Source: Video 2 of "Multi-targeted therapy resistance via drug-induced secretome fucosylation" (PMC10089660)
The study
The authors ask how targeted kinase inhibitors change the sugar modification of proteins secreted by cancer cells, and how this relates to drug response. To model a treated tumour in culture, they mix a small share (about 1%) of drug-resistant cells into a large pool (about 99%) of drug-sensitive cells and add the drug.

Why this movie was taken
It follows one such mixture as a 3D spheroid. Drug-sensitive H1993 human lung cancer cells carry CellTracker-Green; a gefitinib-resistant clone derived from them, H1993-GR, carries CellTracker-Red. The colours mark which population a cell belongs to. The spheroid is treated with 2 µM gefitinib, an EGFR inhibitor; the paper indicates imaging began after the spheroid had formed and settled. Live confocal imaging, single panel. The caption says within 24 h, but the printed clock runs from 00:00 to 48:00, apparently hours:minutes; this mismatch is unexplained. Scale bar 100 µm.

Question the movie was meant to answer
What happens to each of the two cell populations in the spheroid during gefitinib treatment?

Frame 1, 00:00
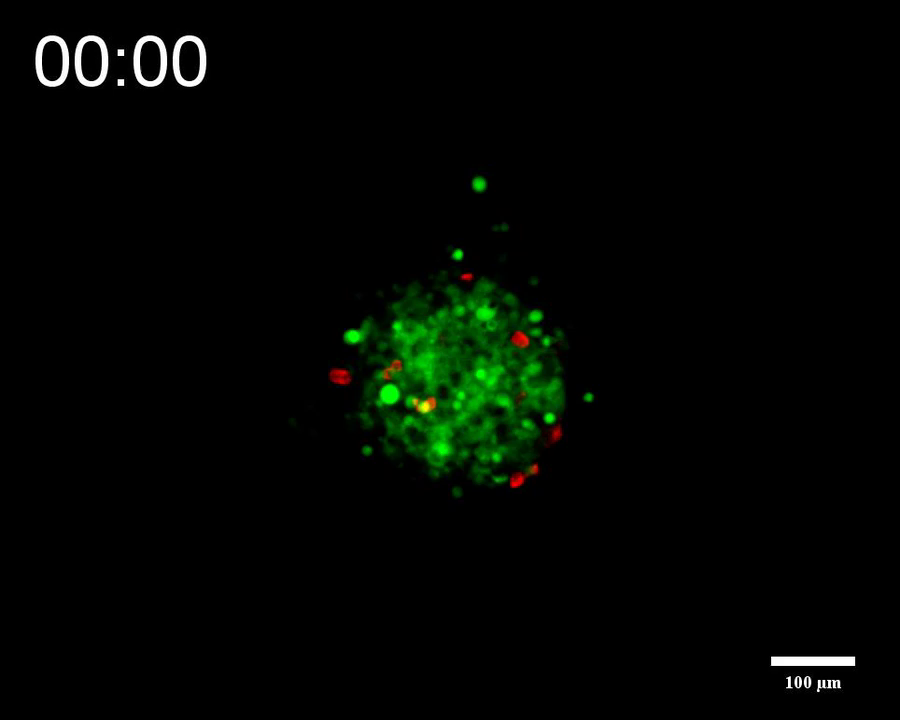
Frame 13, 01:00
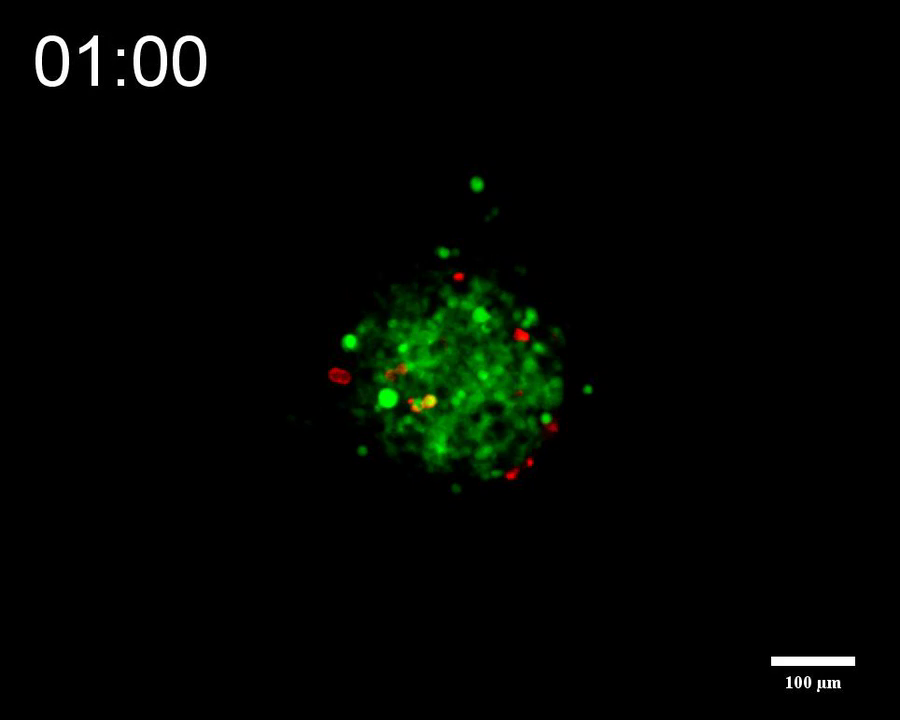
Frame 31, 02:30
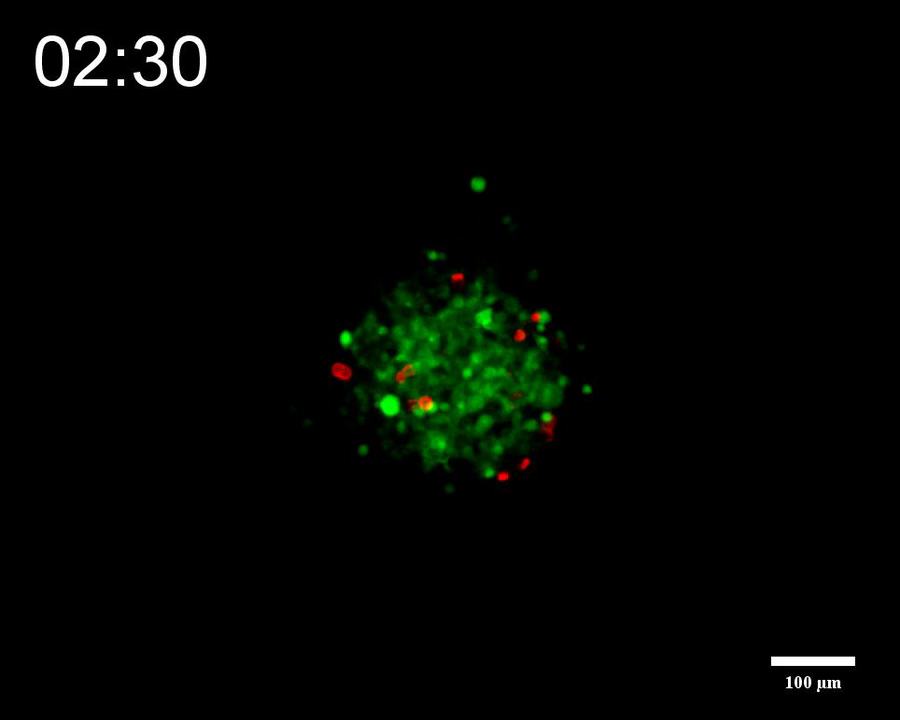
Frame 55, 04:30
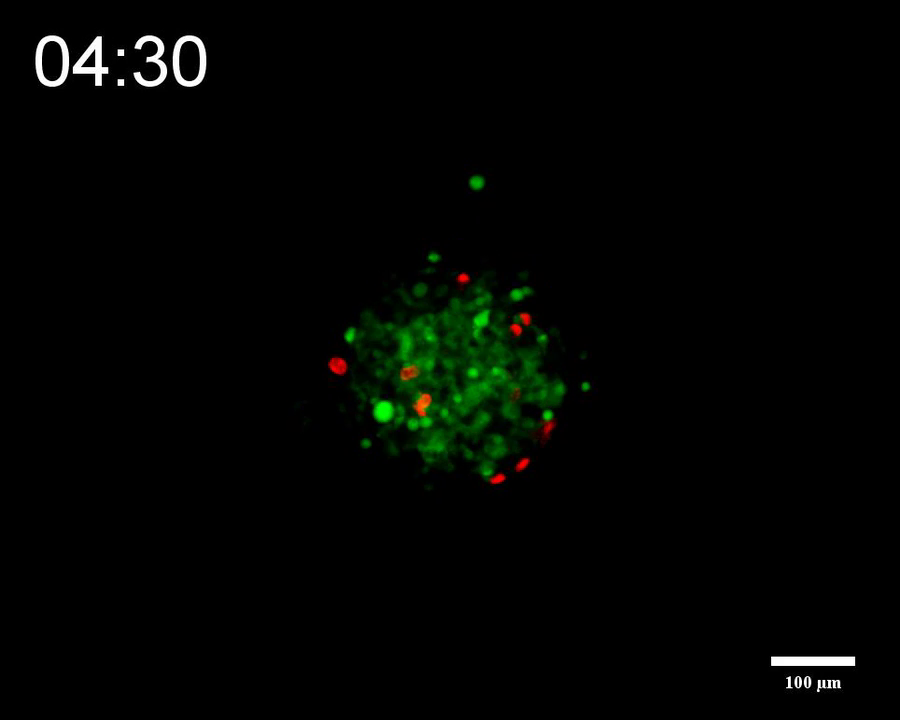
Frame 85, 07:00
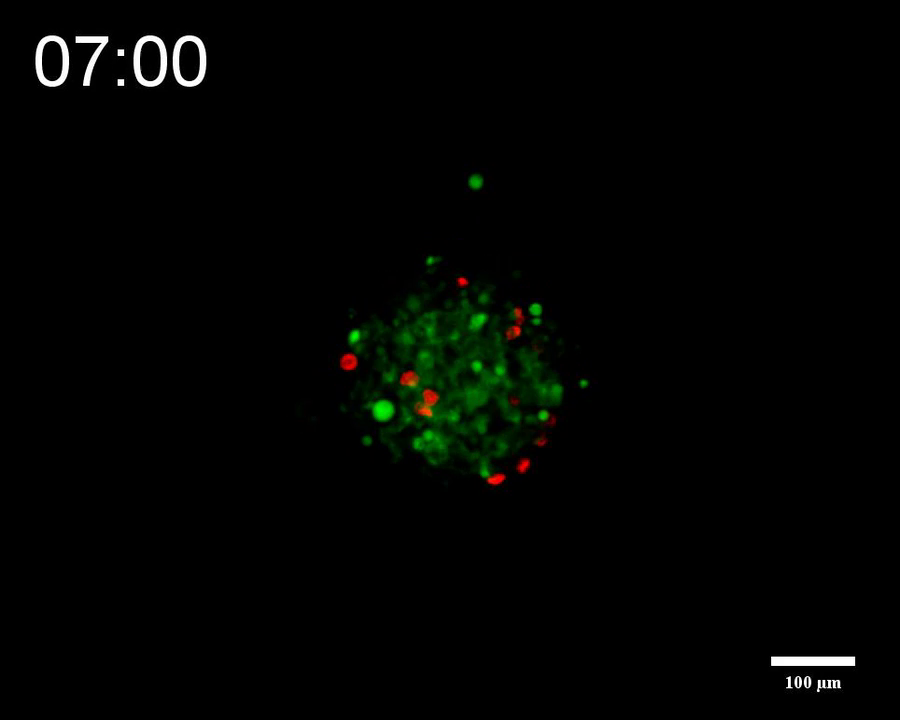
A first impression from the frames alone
The sensitive core loses its label almost as a single exponential from the first image, as dye clearance would. Frames: the core readings already noted (about 90% at 01:00, 75% at 02:30, just under 50% at 07:00, 25% at 15:30, 10% at 27:30, 2% at 48:00) work out to a loss of about 0.11 per hour early and 0.08 per hour late, with no lag or step. Knowledge: drug-induced apoptosis in a population usually starts after a delay and gives a sigmoid curve, whereas dye export, hydrolysis or bleaching is first order. Inference: most of the apparent shrinkage of the sensitive population may be a nearly constant per-cell clearance rate, with deaths forming a small separate component. Green loss would then be a poor readout of killing.

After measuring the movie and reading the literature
Drug-treated cells fade gradually before they vanish
In two of two drug-treated tumour spheroids the sensitive cells' green label fades across the whole population while the number of green spots hardly changes for a day, so falling green light cannot be read as a count of dead cells, although why the label fades was not tested.

Two tests this claim needs cannot be run here: a matched untreated spheroid under fixed display settings, and a marker of cell death. The cause of the fading is therefore inferred.

What is seen is clear. The green of the core falls from the first image, without a lag, close to one exponential (0.089 per hour, half-time 7.8 h on the printed clock). A small fast component fits better, and black-level clipping shapes the tail after about 30 h. The first reader's observation holds.

The curve does not identify the cause, since random death at a constant rate has the same mean. I asked whether spots vanish or dim. Spots number 86 at the start and 79 at 24 h, while median brightness falls from 119 to 21; in the PC9 spheroid, 275 and 271, with brightness down fourfold. Removing cells at random from the first frame leaves 12 and 91. But if each dying cell left a 20% ghost, the count would also hold (75 and 226), so counts alone do not decide. Brightness does: one-step loss must leave a tail of untouched bright cells. At 12 h the brightest tenth of spots starts at 85 in the main movie; heterogeneous dimming predicts 79 and step death 173-189. In Video 3 it is 89, against 86 and 139-149. Both movies follow dimming.

Some measurements go the other way. At 4 h the spread in the main movie resembles step death. Only 13 of 86 main-movie spots could be followed for 8 h, so persistence of individual cells is not shown there; in Video 3, 156 of 275 were followed and dimmed to 0.58. By 48 h only 34 of 86 and 111 of 275 spots remain. Red is stable here but falls to 0.66 in Video 3.

Ordinary clearance, the reader's cause, is possible but not favoured. The paper's DMSO spheroids stay bright at 72 h while drug-treated ones dim, and untreated Video 1 fades slowly, though its scaling jumps. Stem cells lose 69% of this dye in a week. Bleaching looks minor: one detached body faded six times slower than the core, though another faded fast. I infer drug-associated fading, at about even odds, and cannot choose between leak, export and turnover.

The paper plots the fall as regression, and I found no spot-level analysis. Its 2D data, with sensitive cells near 80% of survivors and modest caspase at day 2, are compatible with fading before death. But the fading bodies may themselves be slowly dying. The safe conclusion is narrow: in these two spheroids, green intensity over the first day does not count dead cells.

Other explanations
1) Ordinary drug-independent dye clearance (the first reader's reading): ~25%. For: graded, immediate, near first-order, in 2 of 2 movies. Against: DMSO retention, slow Video 1 fall, CMFDA loss of 69% in 7 days in another cell type (~0.007/h is my arithmetic). Not excluded; the needed matched control does not exist here.
2) Photobleaching as main cause: ~12%. Against: one detached body in the same frames fell 0.014/h versus core 0.089/h; one edge body went 187 to 165 in peak from 12 to 48 h. For: another free body faded quickly, and a third backtracked one fell 126 to 53. Only these few bodies; dead or fixed dye may bleach differently.
3) One-step death, with or without a dim ghost: ~8% as main cause. An exponential mean does not exclude it. Against: missing bright tail at 12-24 h in both movies, planted steps. For: main-movie spread at 4 h resembles step death; 19% of 194 Video 3 tracks lost >50% in 1 h at some time, some through tracking swaps.
4) Focus or opacity: ~5%. Red stays 0.97-1.35 of start in main, but falls to 0.66 in Video 3; 1-h shifts <=0.4 px in main, <=1 px in Video 3.
5) Black-level clipping: shapes the tail after ~30 h only.

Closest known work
Nearest opened: PMC6593614 (passages): CellTracker Green in mesenchymal stem cells loses 69% of intensity in 7 days. Same: label fades in labelled cells. Differs: far slower, no kinase inhibitor, 2D. Left as new: spot number held while brightness falls, in two inhibitor-treated spheroids, and a rate faster than that report.
PMC3826144 (passages): MRP and MDR inhibitors did not alter CMFDA staining in flatworms, and it is called a good long-term tracker. Argues against simple export, in another organism.
PMC6100089 (not opened; abstract): GFP fluorescence as viability readout in A549 cells; different label.
Seven searches found no report of graded CellTracker loss versus cell loss under kinase inhibitor; they match titles and abstracts only.

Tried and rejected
Exponential shape as evidence of mechanism: rejected, random death gives the same mean. Peak count alone: insufficient, because death leaving a 20% ghost keeps 75 of 86 (main) and 226 of 275 (Video 3) peaks at 24 h; brightness distributions were added. Local-window tracking in main: 54 of 80 tracks jump falsely. Frame-to-frame linking in main: 13 of 86 followed for 8 h. Video 3 local-window tracks drift by a median 22 px, so their fractions are secondary. Wrong seed for detached dot, redone. Video 1 as a stability control: background jumps 0-20 grey levels, weak evidence only.

